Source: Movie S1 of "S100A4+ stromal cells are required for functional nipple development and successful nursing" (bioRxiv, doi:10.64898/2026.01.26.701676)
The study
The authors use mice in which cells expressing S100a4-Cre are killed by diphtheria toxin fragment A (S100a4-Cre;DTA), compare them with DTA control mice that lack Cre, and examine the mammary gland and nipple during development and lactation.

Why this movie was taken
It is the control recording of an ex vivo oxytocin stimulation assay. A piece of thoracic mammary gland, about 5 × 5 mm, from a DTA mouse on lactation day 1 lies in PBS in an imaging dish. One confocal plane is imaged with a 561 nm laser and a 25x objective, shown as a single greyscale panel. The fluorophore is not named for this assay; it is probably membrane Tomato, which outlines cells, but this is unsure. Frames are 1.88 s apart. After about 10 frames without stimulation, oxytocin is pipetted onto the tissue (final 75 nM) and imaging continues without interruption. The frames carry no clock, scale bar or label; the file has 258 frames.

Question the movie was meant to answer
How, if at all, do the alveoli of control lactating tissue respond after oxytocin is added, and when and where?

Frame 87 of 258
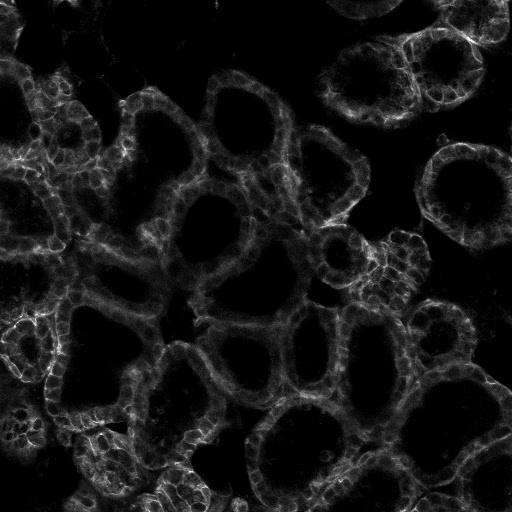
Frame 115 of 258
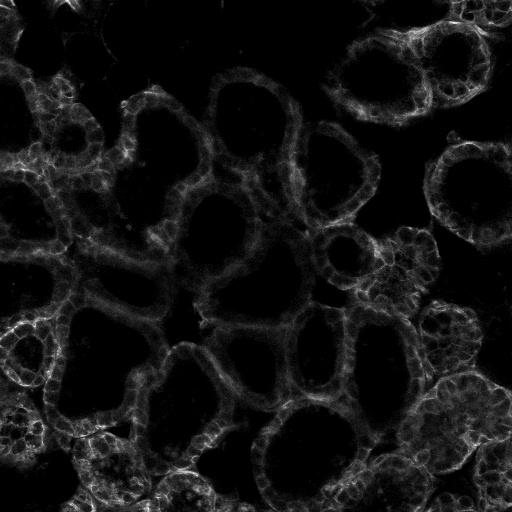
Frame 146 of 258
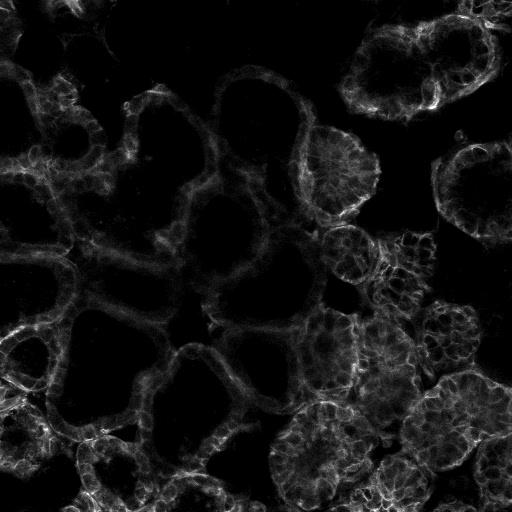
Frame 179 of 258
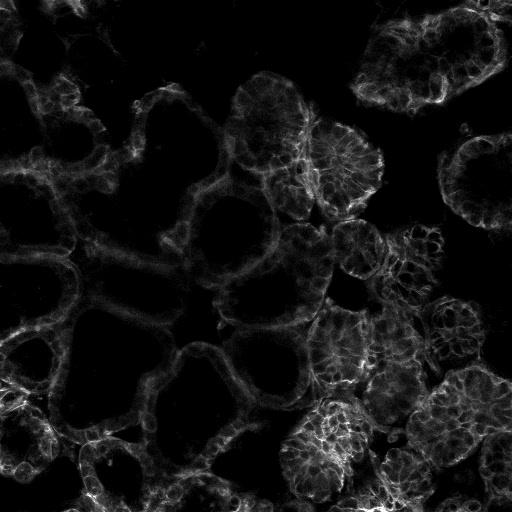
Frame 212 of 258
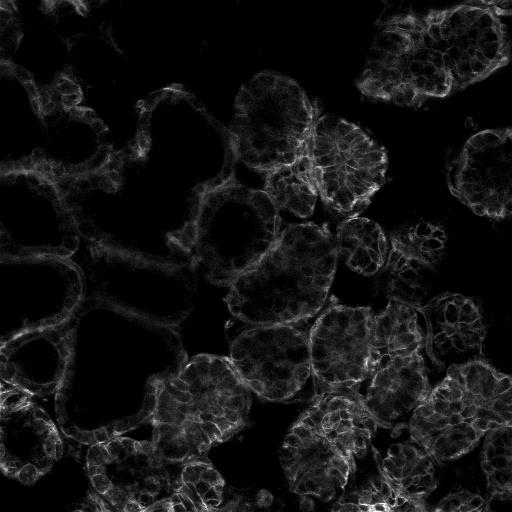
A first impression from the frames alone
Recruitment is stepwise and skips sacs, and the exposed lone alveolus is not first. Closure starts at one margin and reaches the bell-shaped sac about 3 min later, which looks like hormone penetrating the tissue. However, the small alveolus beside the adipocyte stays open while a sac beyond it closes by frame 133, closing only by 140. The separate alveoli, which look well exposed, narrow slowly instead of leading. Simple diffusion predicts an order set by access, so receptor number, myoepithelial threshold, filling or shared ductules may contribute. Access outside the plane is unknown because dark spaces may be fat rather than bath.

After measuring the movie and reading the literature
Milk sacs contract in an oxytocin side-to-side sweep
In one piece of gland given oxytocin, 16 milk sacs begin to narrow roughly in order from right to left, and the lone sac that seemed late appears to start with the first group but squeezes slowly.

What is missing comes first. Nothing in this file shows when oxytocin reached each sac or how deep each lay, so the cause of the order is untested. The paper's figure of this assay, S3, could not be displayed; only its legend was read.

The sacs close one at a time, from the lower-right sac at frame 108 to the bell-shaped sac at 197, about 167 s later. The inversion the first reader saw is real: the sac beyond the small alveolus fills at 130, the small one at 139, in the same order at four of four thresholds (visible).

The conclusion drawn from it is weaker. Full closure mixes when a sac starts with how fast it squeezes. The lone alveolus on the right fills near frame 199, yet its lumen area, outer height and a circle fitted to its outer wall all turn at about 105-110. It probably starts with the first responders. A stricter rule dates the radius change to 122, and two of three lumen thresholds gave 175, so this is likely rather than certain.

Scored by onset of narrowing, 16 of 16 measurable sacs give a right-to-left trend (Spearman 0.97, leave-one-out R2 0.81), with 6 of 120 pairs out of order. This full trend depends on the early lone sac: scored late, it drops to 0.07. The sturdier result is narrower: 11 of 11 abrupt closers follow the trend whether scored by onset (0.82) or by filling (0.73). The small alveolus lies on the line; its neighbour is 13 frames early, within 1.6 s.d., while one other sac is 20 frames late.

The plainest reading is one-sided hormone access: oxytocin was pipetted onto a 5 mm piece, imaged from below in one plane. A wave passed between neighbours, perhaps by displaced milk, would give much the same map, since lumens widen before closing; focus drift may contribute. Intrinsic differences may explain residuals and closing speeds. Movie S2, from mutant tissue, is also staggered but moves in patches rather than a sweep, which counts against access alone; too few lumens are open there to test skipping.

Frames 1-8 belong after frame 258 and are not baseline.

The paper reports only that alveoli contracted. The nearest opened work shows repeated oxytocin contraction in mammary organoids; the most relevant tissue study was not readable. What remains is an onset map from one field and an untested difference in closing speed: an ordinary finding.

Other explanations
1. Intrinsic sensitivity (receptors, threshold) or lobule membership sets the order: about 15%. For: H before G, O late, patchy S2. Against: spatial trend in the 11 abrupt closers. May explain residuals of about 9 frames (17 s) in any case. Untested.
2. Spread between neighbours, by stretch from displaced milk, shared ductules or coupling: about 15%. For: lumens dilate before closing, and it gives the same map. Against: J and L, apparently separate in this plane, seem to start with the first group; but that rests on the J and L onsets, and out-of-plane links are unknown.
3. Filling state: about 3%. Lumen area is unrelated to onset (rho 0.07) or residual (-0.21, p 0.44), 16 alveoli.
4. Focus drift makes false onsets: about 2% for the abrupt closures, which reverse and repeat in D, E, I and P; more serious for gradual onsets J, K, L and N.

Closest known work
Nearest opened: PMC7098375 (Sumbal 2020, same laboratory; passages opened). Same: oxytocin makes mammary epithelium contract repeatedly (organoids, about once per 10 s), compared there with alveolar 'warping' in oxytocin-treated lactating tissue (cites Stewart 2019). Left over: an onset map across neighbouring alveoli in tissue, and slow versus abrupt closure.
Stewart 2019 / Stevenson 2020: lead from a check and memory; not found, not read; may already describe asynchronous contraction.
PMC7729293 (passages opened): milk ejection defect, no live onset order in passages read.
PMC7003847 (passages opened): myoepithelial network contracting to oxytocin, no timing in passages read.
PMC6028591 (passages opened): lacrimal acini contracting to oxytocin; other gland.

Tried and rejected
Fill time over all sacs as the onset measure: leave-one-out 0.01, since slow closers score late; kept only for the 11 abrupt closers (0.73). First onset tables had failures: B missing, S a false low-amplitude call, L ambiguous. The automated rule returned late re-contractions for A and P, and 254 for N at one threshold; these were read from area series. With J, K, L and N late and I at 158, leave-one-out is 0.12. Lumen size as predictor: rejected. Diffusion coefficient: not attempted, no scale or arrival time. Pipetting frame: a drift change near frames 13-17 is only suggestive.

